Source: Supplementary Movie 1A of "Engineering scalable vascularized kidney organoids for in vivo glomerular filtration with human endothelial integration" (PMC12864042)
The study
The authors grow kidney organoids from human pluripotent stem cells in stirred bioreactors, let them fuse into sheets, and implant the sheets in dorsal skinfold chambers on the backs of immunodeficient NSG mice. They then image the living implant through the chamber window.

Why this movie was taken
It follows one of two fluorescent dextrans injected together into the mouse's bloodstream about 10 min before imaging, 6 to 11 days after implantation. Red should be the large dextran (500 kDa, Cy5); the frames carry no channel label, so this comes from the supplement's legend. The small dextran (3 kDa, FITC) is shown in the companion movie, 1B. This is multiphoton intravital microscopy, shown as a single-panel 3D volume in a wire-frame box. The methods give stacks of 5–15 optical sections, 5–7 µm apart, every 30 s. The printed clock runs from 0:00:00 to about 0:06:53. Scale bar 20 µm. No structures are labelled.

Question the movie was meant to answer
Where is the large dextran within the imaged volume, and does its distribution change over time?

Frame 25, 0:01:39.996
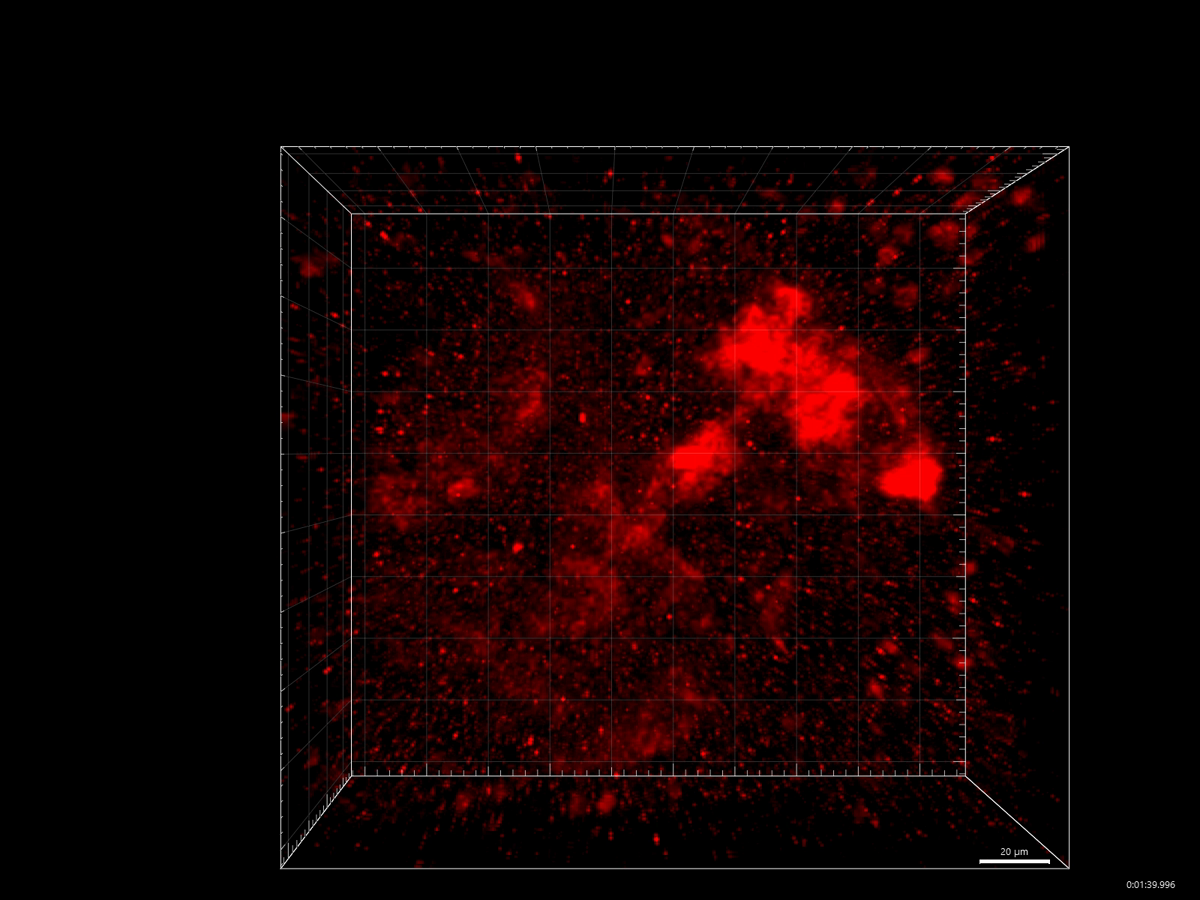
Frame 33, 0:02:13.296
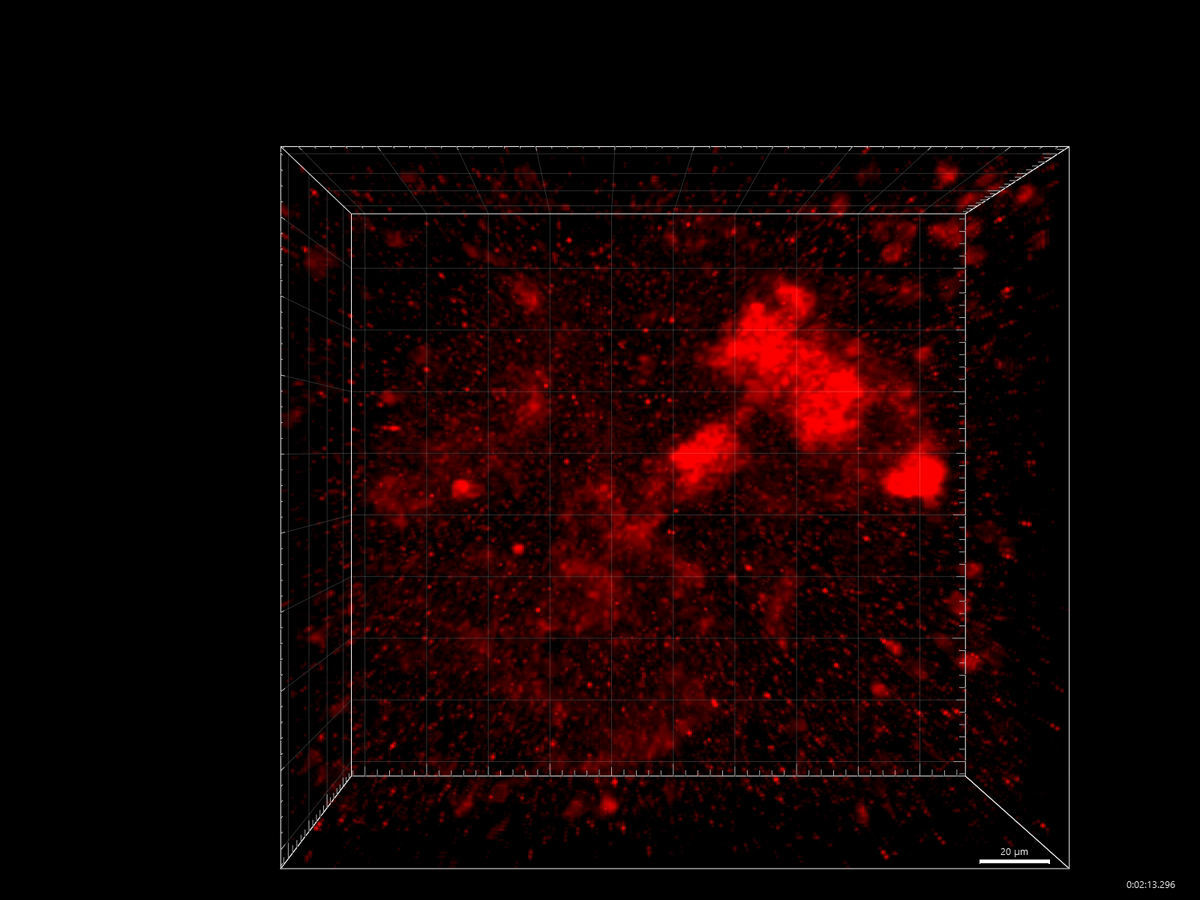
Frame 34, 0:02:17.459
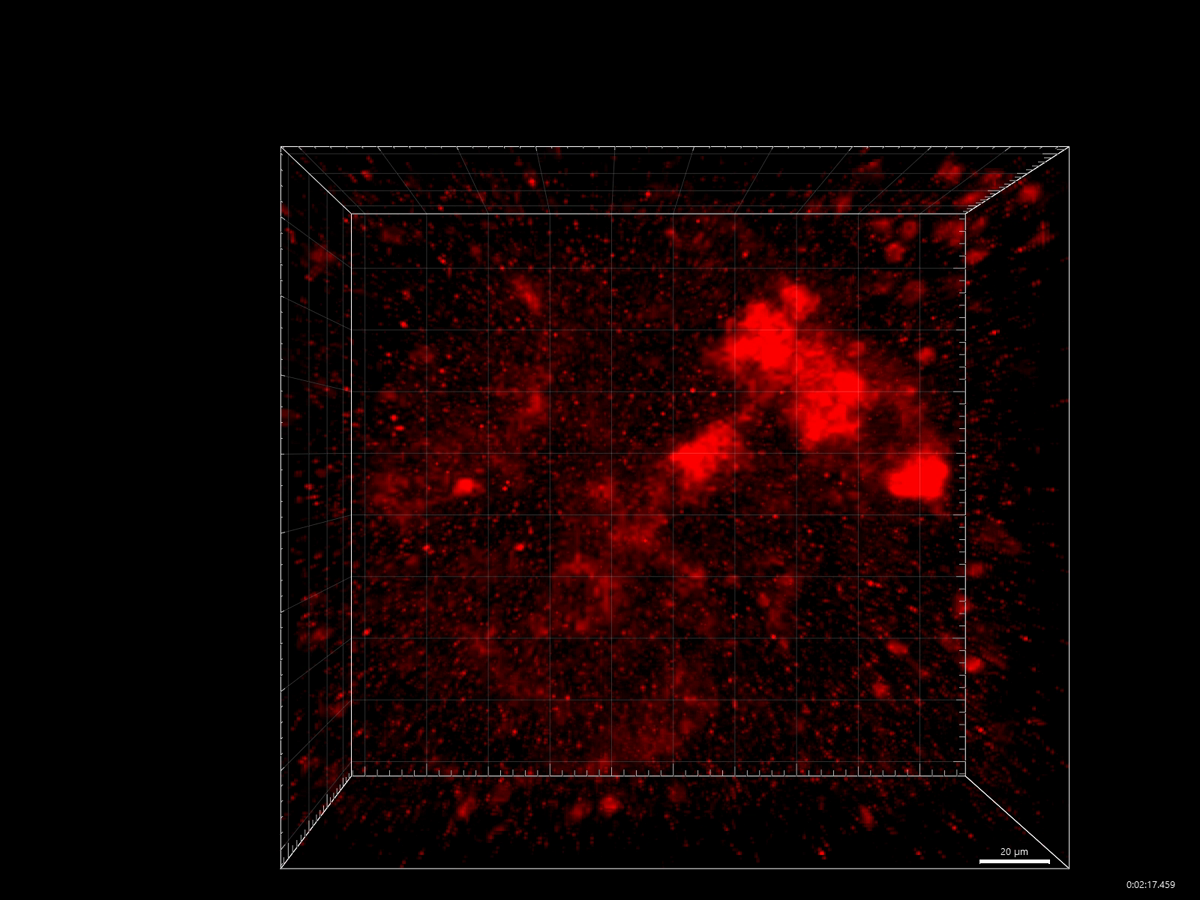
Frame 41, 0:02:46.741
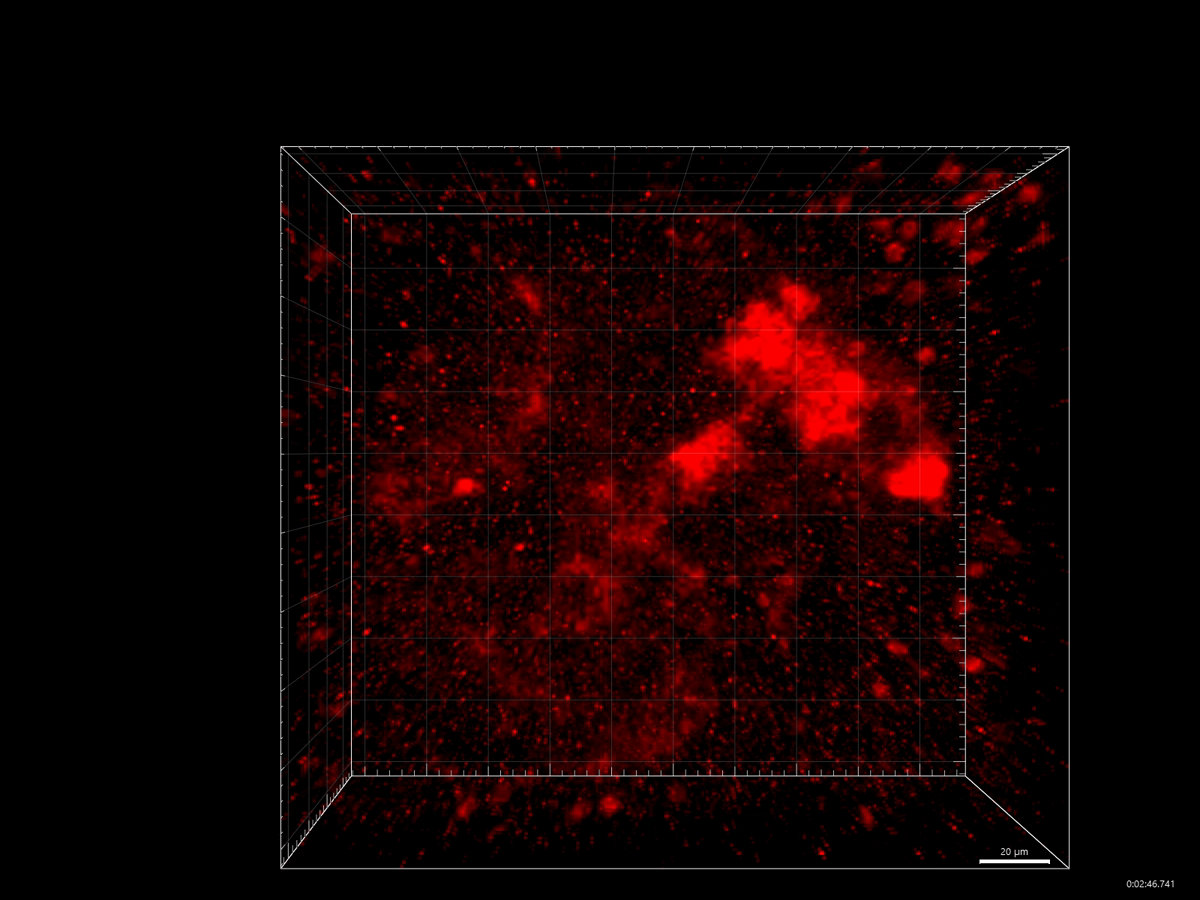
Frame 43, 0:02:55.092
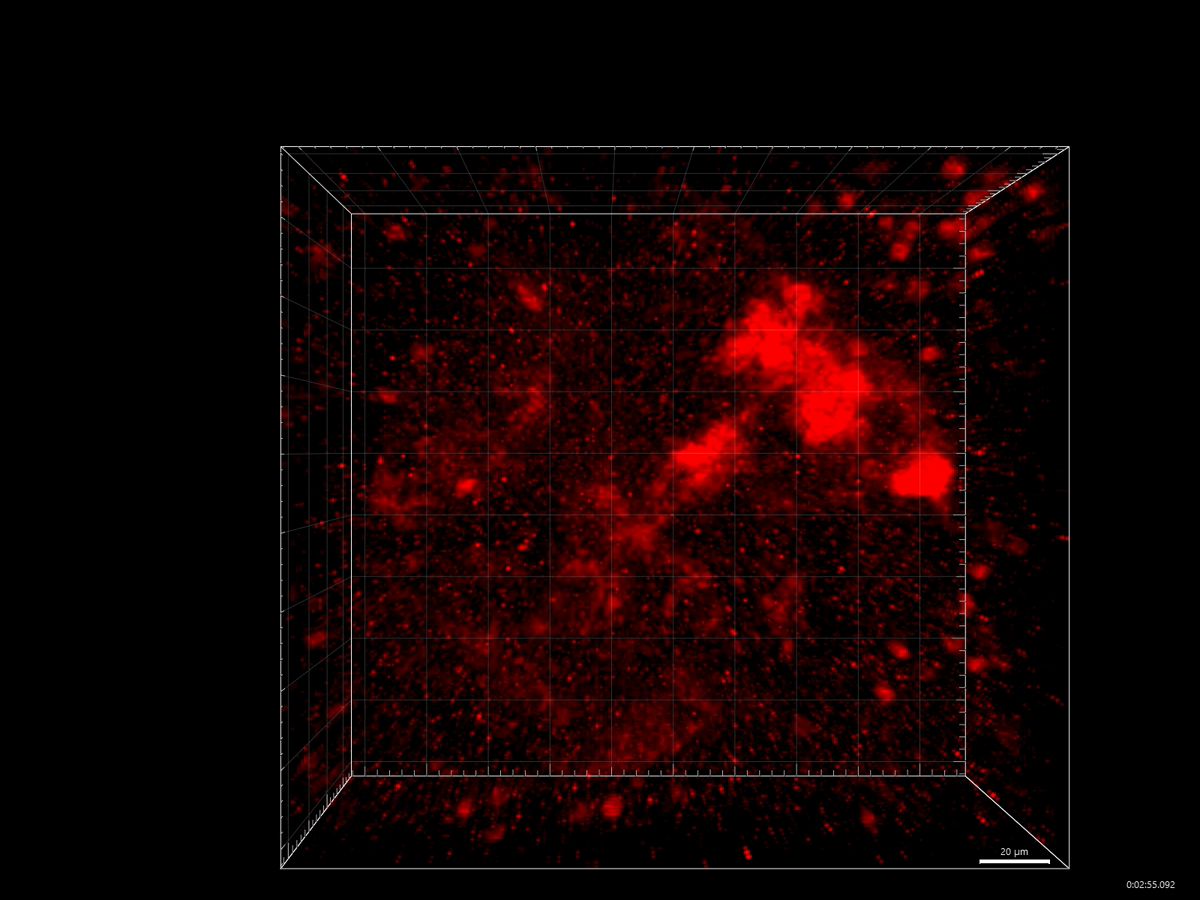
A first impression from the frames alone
A subset of rounded, probably cellular, spots becomes brighter and more numerous in the large-dextran channel. The spots are faint in the first scan. By about 4:00 many are bright and discrete, and by 6:53 they are the most conspicuous features outside the main bodies. Earlier comparison with the companion movie placed most of them on rounded cells bright for the small tracer, with only a minority of such cells carrying a large-dextran spot. That selectivity would suit a phagocyte subset, since macrophages take up large dextrans by endocytosis. It could also suit dying, permeable cells. The spots move outward as they brighten, so tissue rising into better-sampled depth is a strong rival.

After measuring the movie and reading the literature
Some stained nuclei brighten in the large-dextran channel
In one seven-minute recording, 21 of 130 tracked cells at the rim of the imaged graft clearly brightened in the channel meant for the large blood tracer, but the glow is centred on what look like dye-stained nuclei, so stray nuclear-dye light is a likelier cause than scavenger cells, although the cause was not tested.

What cannot be tested comes first. No Hoechst-only or pre-injection scan, raw z-stack, viability dye or macrophage marker is available, and green is clipped. The cause of the brightening is therefore inference, and the movie has no independent repeat: 1B carries the same red data.

What is seen. The movie holds 13 scans. Of 130 rim cells tracked through green, 21 gain more than 30 grey levels in red and 4 lose as much; 25 rise and 6 fall at a 5% false discovery rate, while shuffled traces give 0-1. Strong spots increase from 6 to about 28, but weakly visible spots hardly increase and noise specks stay flat. Tracked strips show the same bodies reddening gradually.

Counts against a broad claim matter. None of 82 inner cells gains more than 30 and 17 lose that much. Blobs already red at the first scan do not rise on average: 11 of 57 go up and 11 down. That pick is biased downwards, as the pick at scan 9 is biased upwards (32 of 39 rise). So a minority at the rim brightens.

What the spots are. Hoechst was injected before the dextrans. Fig. 6D shows the same volume, and the green bodies of 1B match its Hoechst nuclei by eye. Red spots are centred in these bodies (offset about 0.37 of a radius, null about 0.75), and risers start with more clipped green.

Interpretation. Intact nuclei should exclude 500 kDa dextran (established knowledge). Light from nuclear dye or FITC reaching the far-red detector is my leading reading, at about 45%. Hoechst conversion with some red emission is published, but not under these conditions. Against it, all nuclei were scanned yet few brighten. Dying cells fit the location too. Macrophages are known to take up large blood-borne dextran, followed over hours with markers; nothing here identifies them.

Drift. Tissue moves towards the viewer, and gain follows outward motion weakly (rho 0.25). But all 21 risers have a near neighbour that moves similarly and hardly brightens (59 v 6 grey levels), and motion quartiles show no trend. Neighbours may differ in depth, and the outermost bin shows no late gain, so drift remains possible.

In the paper. The rise is not reported in the passages and figures examined, including Supplementary Figs 7-9.

Verdict. A minority of rim cells really brightens in this rendering. The phagocyte reading is unsupported; an optical or dye artefact is most likely, but unproven.

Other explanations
1. Dying, permeable cells taking up large dextran, dye or becoming autofluorescent, about 20%. FOR: compact, nucleus-centred, in a minority. AGAINST: no viability marker, no blebbing resolved; not testable here. 2. Axial drift and coarse z-sampling as the main cause, about 20%. FOR: drift measured; gain correlates weakly with outward motion (rho 0.25, p=0.004); rim gains while inner cells fade; the outermost bin shows no late gain (30 to 21). AGAINST: all 21 risers have a non-riser within 60 px (median 30 px) with similar outward shift (0.056 v 0.049) but gain 6 rather than 59; risers by motion quartile are 3, 8, 4, 6, with no trend; at matched edge positions 0.78-0.90 red is higher late (about 24 v 50). Neighbours on screen can differ in depth, so this weakens but does not exclude drift. 3. Macrophages, about 12%. FOR: a minority with gradual rise; dermal macrophages take up blood-borne 2 MDa dextran. AGAINST: centred nuclear-like fill; published uptake followed over hours; no marker; fixed grafts are said to hold large dextran only in vessels. 4. Gain change, about 3%: specks and mean red steady.

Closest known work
Nearest for the favoured cause: PMC6392149 (opened). Same: Hoechst 33342 in nuclei gives false signal in another channel after laser exposure. Differs: 405 nm laser, cultured cells, mainly green. Left as new: only an unexplained far-red rise in 21 of 130 rim cells of one two-photon graft movie. PMC4246133 (opened): Hoechst 33258 turns green-emitting after UV; fixed cells, no far-red shown. PMC4961461 (opened): marker-proven dermal perivascular macrophages progressively take up intravenous 2 MDa dextran; ear skin, from 30 min after injection, over hours. PMC4814926 (listed in a check, not opened): two-photon conversion of cyanine dyes to blue-shifted products.

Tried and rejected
Frame-by-frame change: only 13 scans exist. Gain change: specks flat. Many new spots: weak-blob count nearly flat. General rise of spots visible at scan 1: 11 up, 11 down of 57. Uniform multiplier on all nuclei: ratio 0.40-2.53, median 1.14. Drift alone: weakened by the 21 matched neighbours, not excluded. Bleed-through slope: green clipped. Independent repeat in 1B: same red data.

